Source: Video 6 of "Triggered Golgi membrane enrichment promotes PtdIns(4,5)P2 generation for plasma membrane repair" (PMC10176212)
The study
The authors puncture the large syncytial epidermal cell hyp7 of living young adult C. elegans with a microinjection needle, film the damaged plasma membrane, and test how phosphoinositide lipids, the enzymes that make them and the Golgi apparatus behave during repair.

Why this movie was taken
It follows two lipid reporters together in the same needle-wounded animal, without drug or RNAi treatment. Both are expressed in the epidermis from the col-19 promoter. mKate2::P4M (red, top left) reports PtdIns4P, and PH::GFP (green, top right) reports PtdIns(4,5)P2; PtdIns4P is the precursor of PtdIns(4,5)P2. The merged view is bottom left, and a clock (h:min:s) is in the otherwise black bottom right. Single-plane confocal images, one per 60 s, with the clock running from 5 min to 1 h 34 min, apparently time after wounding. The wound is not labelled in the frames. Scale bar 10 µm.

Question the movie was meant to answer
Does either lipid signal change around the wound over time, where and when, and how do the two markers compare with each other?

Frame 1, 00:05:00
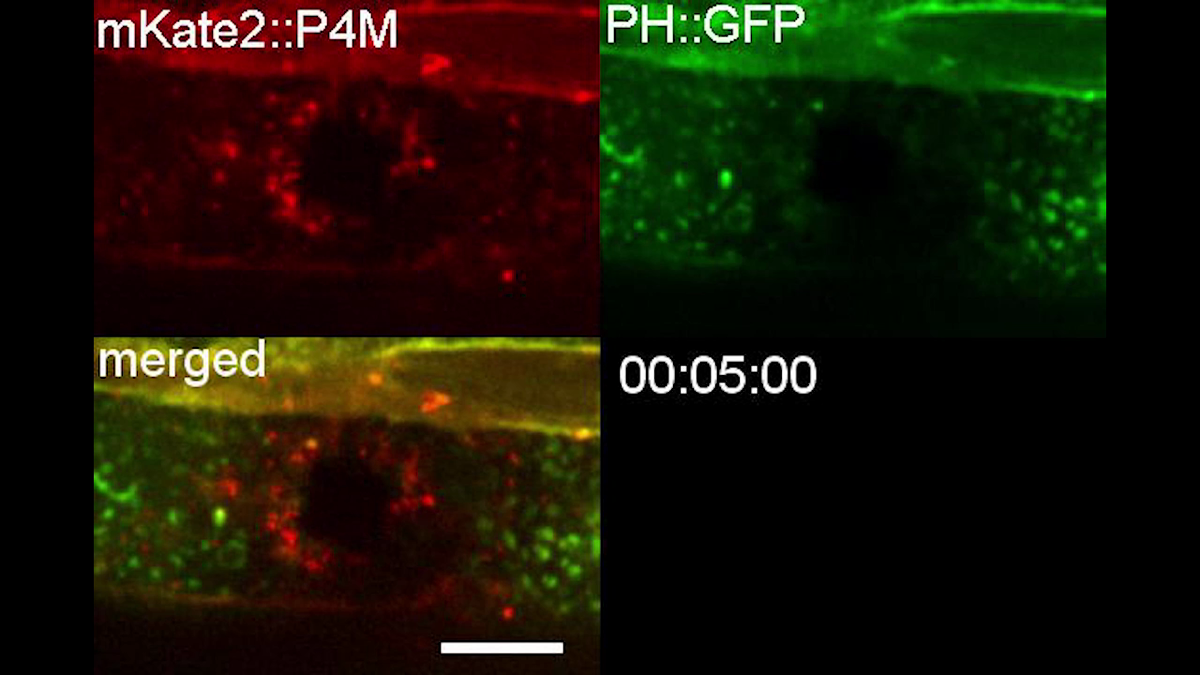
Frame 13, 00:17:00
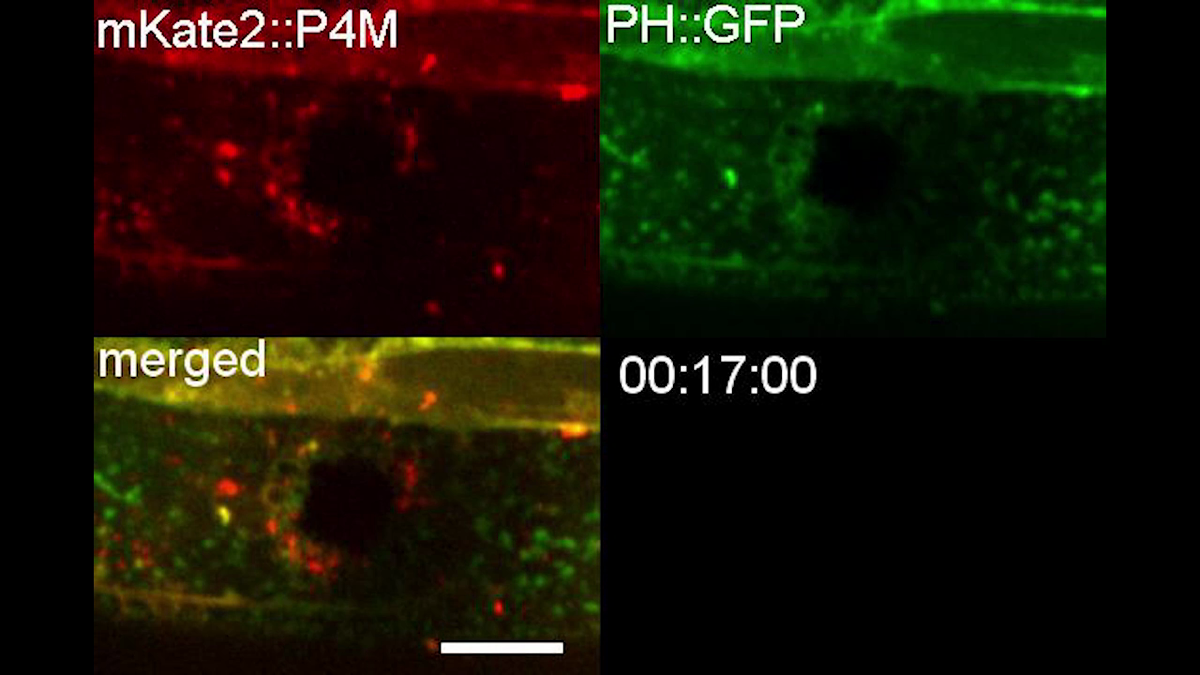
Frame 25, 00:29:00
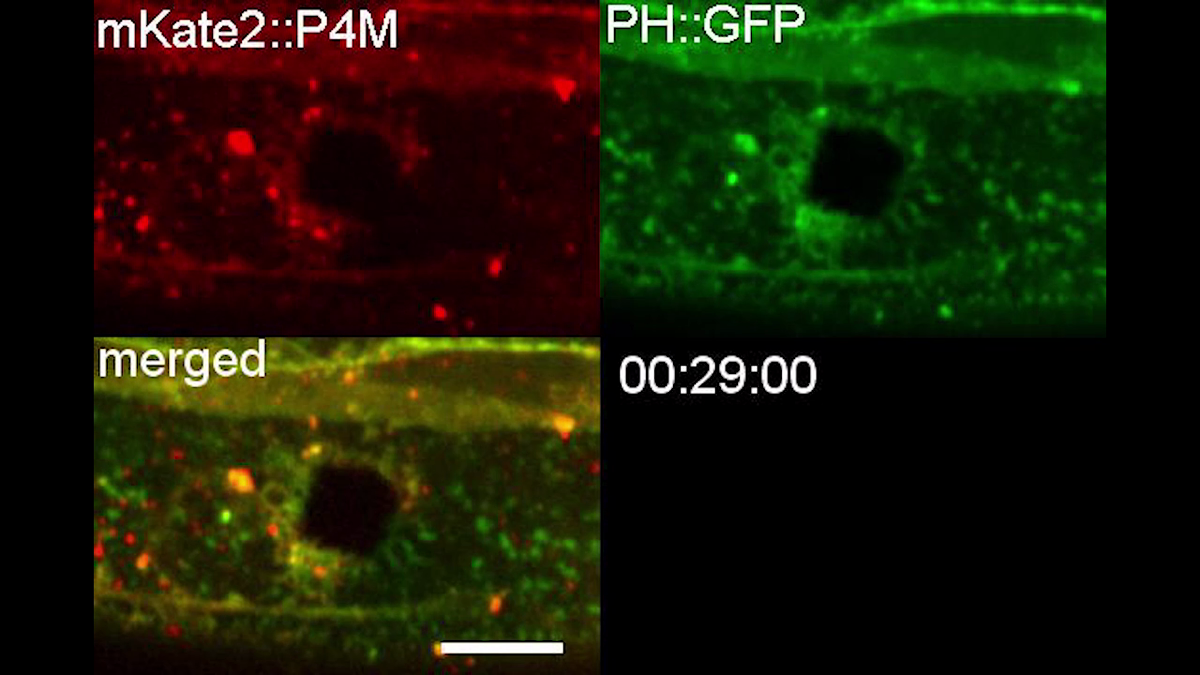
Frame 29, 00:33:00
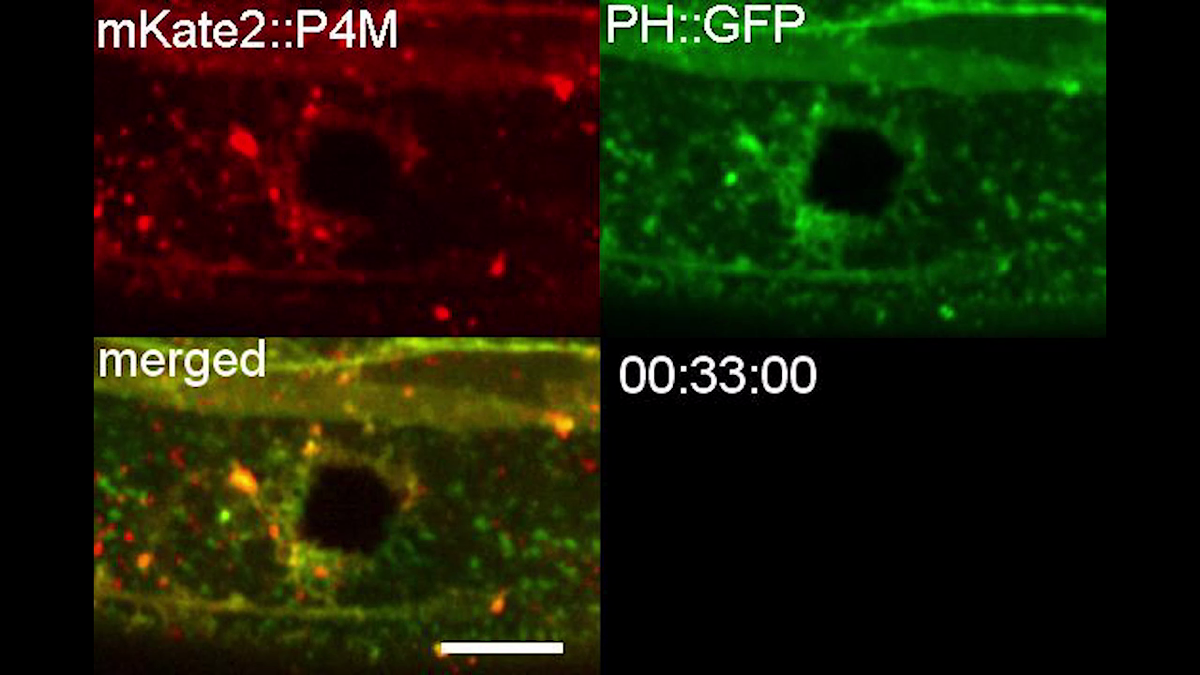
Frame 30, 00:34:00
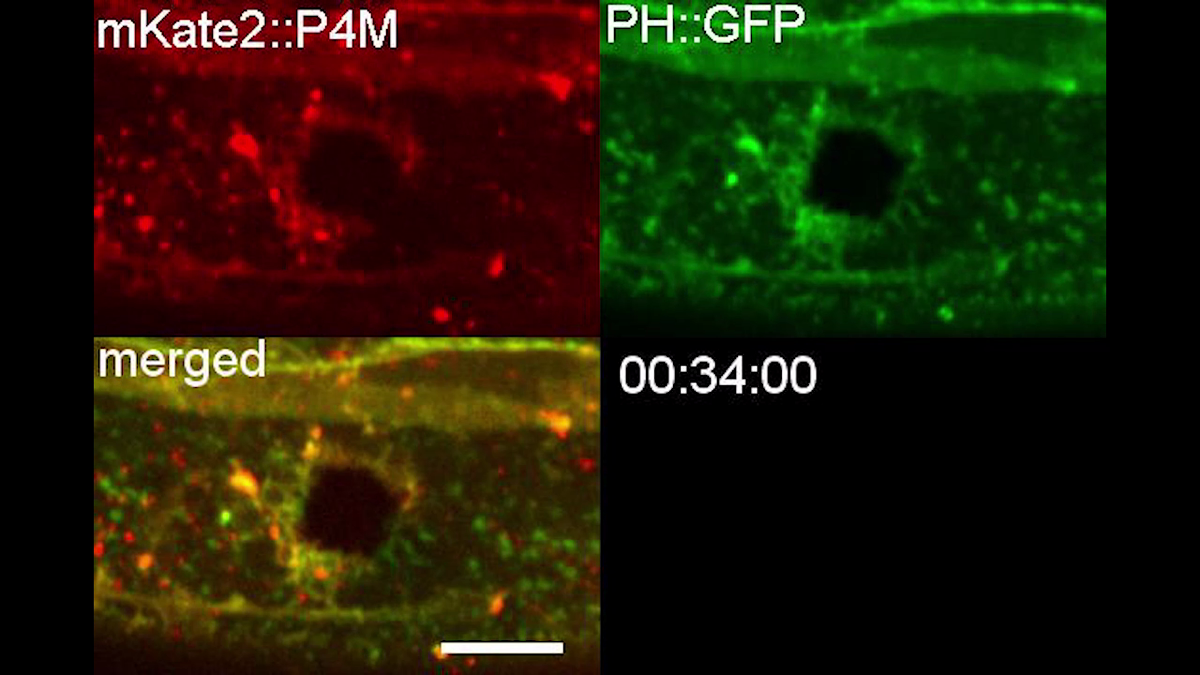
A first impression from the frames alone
A zone around the collar loses its scattered PtdIns(4,5)P2 puncta as the collar fills. In frames 1-21 this zone holds many small PH::GFP puncta, including a trail outside the flank and lower corner. By about frames 55-90 it is mostly dim, with only a few puncta left between a bright collar and bright distant clusters. The notes treat collar gain and distant clustering separately and do not describe this gap. Inference: local compartments may be captured by the collar, swept to one side or the other, or stripped of PtdIns(4,5)P2. This would point to many small donors rather than one large body. A focus change is the main alternative.

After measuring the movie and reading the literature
Spots beside the wound fade mostly in place
Small lipid-marker spots beside one healing worm skin wound seemed to be used up by the repair ring, but 12 of 27 stayed trackable, at most 3 of 27 ended at the ring, and spots far away faded as much.

Limits first: this is one wound in a single-plane film. No z-stack, 90 min unwounded film or photoconversion exists in the material, so the cause of fading is untested.

The first reader saw a zone between collar and distant clusters lose its PtdIns(4,5)P2 spots as the collar filled, and proposed many small donors. The zone does not empty. The left gap has 19 PH::GFP spots per frame early and 17 late, with no fall in median grey. A smaller loss is present: spots 10-12.5 µm left of the hole centre dim by about 40%, and the lower-left trail loses about half its spots. Left spots at 12-14 µm increase.

The loss is not special to the gap. Of spots present at the start, 12 of 27 in the left gap, 5 of 13 near right and 9 of 25 far right can still be tracked at frame 84 or later. Spots that persist dim too: 9 of 12 in the left gap and 8 of 9 far right.

Capture fits few of them. Of 27 left-gap tracks, 12 end clear of the collar and 3 end at it, where the widening collar may simply cover them. Long tracks drift rightward together, 0.44 µm per 30 min. On top of this is a slight convergence, whose confidence interval excludes zero; it counts modestly for inward pull, but amounts to about 0.2 µm per 30 min at 15 µm. Outward sweeping is seen in 1 of 38 left tracks. The obvious joining event is one large body near 10 µm.

Focus is a serious confounder: the bottom strip rises from grey 6 to 43 over frames 1-36. Half of the bright-spot loss in the trail falls early, during this change, but a late drop after frame 75 does not. Steady median grey at 10-12.5 µm also argues against bleaching alone, so loss of lipid in place remains possible.

In 2 of 4 wounded movies opened (V2, V10), spots fade, including 16-20 µm away; two were not testable. V10's TGN-38 spots are better kept, yet its PH median falls as bleaching would give, and unwounded V1 dims about 10% in 10 min.

The paper reports no apparent recruitment of neighbouring spots, and Fig. 1D crops most of the gap out. Taffoni et al. is the nearest result: PH domains vanish beyond the wound within seconds, then reorganise.

Verdict: a small patchy loss is seen; a cleared ring and many-donor capture are not supported. Brighter surroundings plus focus change and fading is the likeliest account, not a proven one.

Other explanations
1. Capture of many small spots by the collar: 0.06. FOR: 3 of 27 left-gap tracks end at the collar; slight convergence (slope CI excludes zero). AGAINST: 12 of 27 end clear of it and 12 persist; convergence is about 0.2 µm per 30 min at 15 µm, too slow to empty a zone; the collar itself widens, so 3/27 may be overgrowth. The visible joining is one large body near 10 µm.

2. Sweeping out to the distant clusters: 0.03. AGAINST: 1 of 38 left tracks moves outward, +0.25 µm per 30 min. The far-left result (2/21 kept) is ambiguous because clusters overgrow it.

3. Local loss of PtdIns(4,5)P2 in place: 0.11. FOR: 12 of 15 lost left-gap tracks end clear of the collar; trail and 10-12.5 µm dimming. AGAINST: far right fades at least as much; early trail loss overlaps the focus change.

4. Wide PtdIns(4,5)P2 draw-down after wounding: 0.11. FOR: V10 PH spots at 9-11 µm fall 43 to 26 per 100 µm² (amplitude 23.3 to 11.7) while TGN-38 falls less (62 to 47; 26.0 to 22.5); PH at 16-20 µm falls too, 41 to 26. AGAINST: V10 PH median also falls, 98 to 56, and V1 unwounded falls 49 to 44 in 10 min, as bleaching gives.

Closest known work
PMC10176212 (source; passages opened): same cell and reporter; states no apparent recruitment of neighbouring PH spots. Left over: the counts and track fates here, in one movie.

PMC7043892, Taffoni 2020 (passages opened), nearest: after laser wounding of hyp7, static PH-PLC1δ domains vanish from an area larger than the wound at 15 s, reappear, and reorganise near the wound. Same: peri-wound loss of PH domains. Differs: seconds, laser, no P4M. Left over: slow fading over 90 min, cause unknown.

PMC10010689, meisosomes (passages opened): PH-PLC1δ patches overlap folded plasma-membrane domains, which fits static spots.

PMC13762749, ESCRT-III in hyp7 (passages opened): VPS-32 puncta in a broad peri-wound zone accumulate at large wounds; other marker, gathering rather than clearing.

PMC10831942, caveolae disassemble on lesioning (abstract only): membrane domains break up after wounding in mammalian cells and zebrafish muscle.

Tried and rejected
Box counts with fixed and background-scaled thresholds; distance bands; same detector on V1, V2, V10; kymographs; tracking, focus and offset checks; track-end distance to the collar, contrast of kept spots and a drift-plus-convergence fit.

Positive control: the band measure detects the PH spot loss visible in V10 and the rise of distant clusters here.

Inconclusive: independent drift from the seam strip (-1.8 µm in x) and bottom strip (+1.5 µm) disagree, so rotation, shear or failed registration is possible. The earlier reading of pure drift is withdrawn because slight convergence is measured. Red counts over frames 30-45 are unreliable. Automatic hole edges before frame 50 are unreliable on the right. V3 and V7 viewed only; V4, V5, V8, V9 not opened.

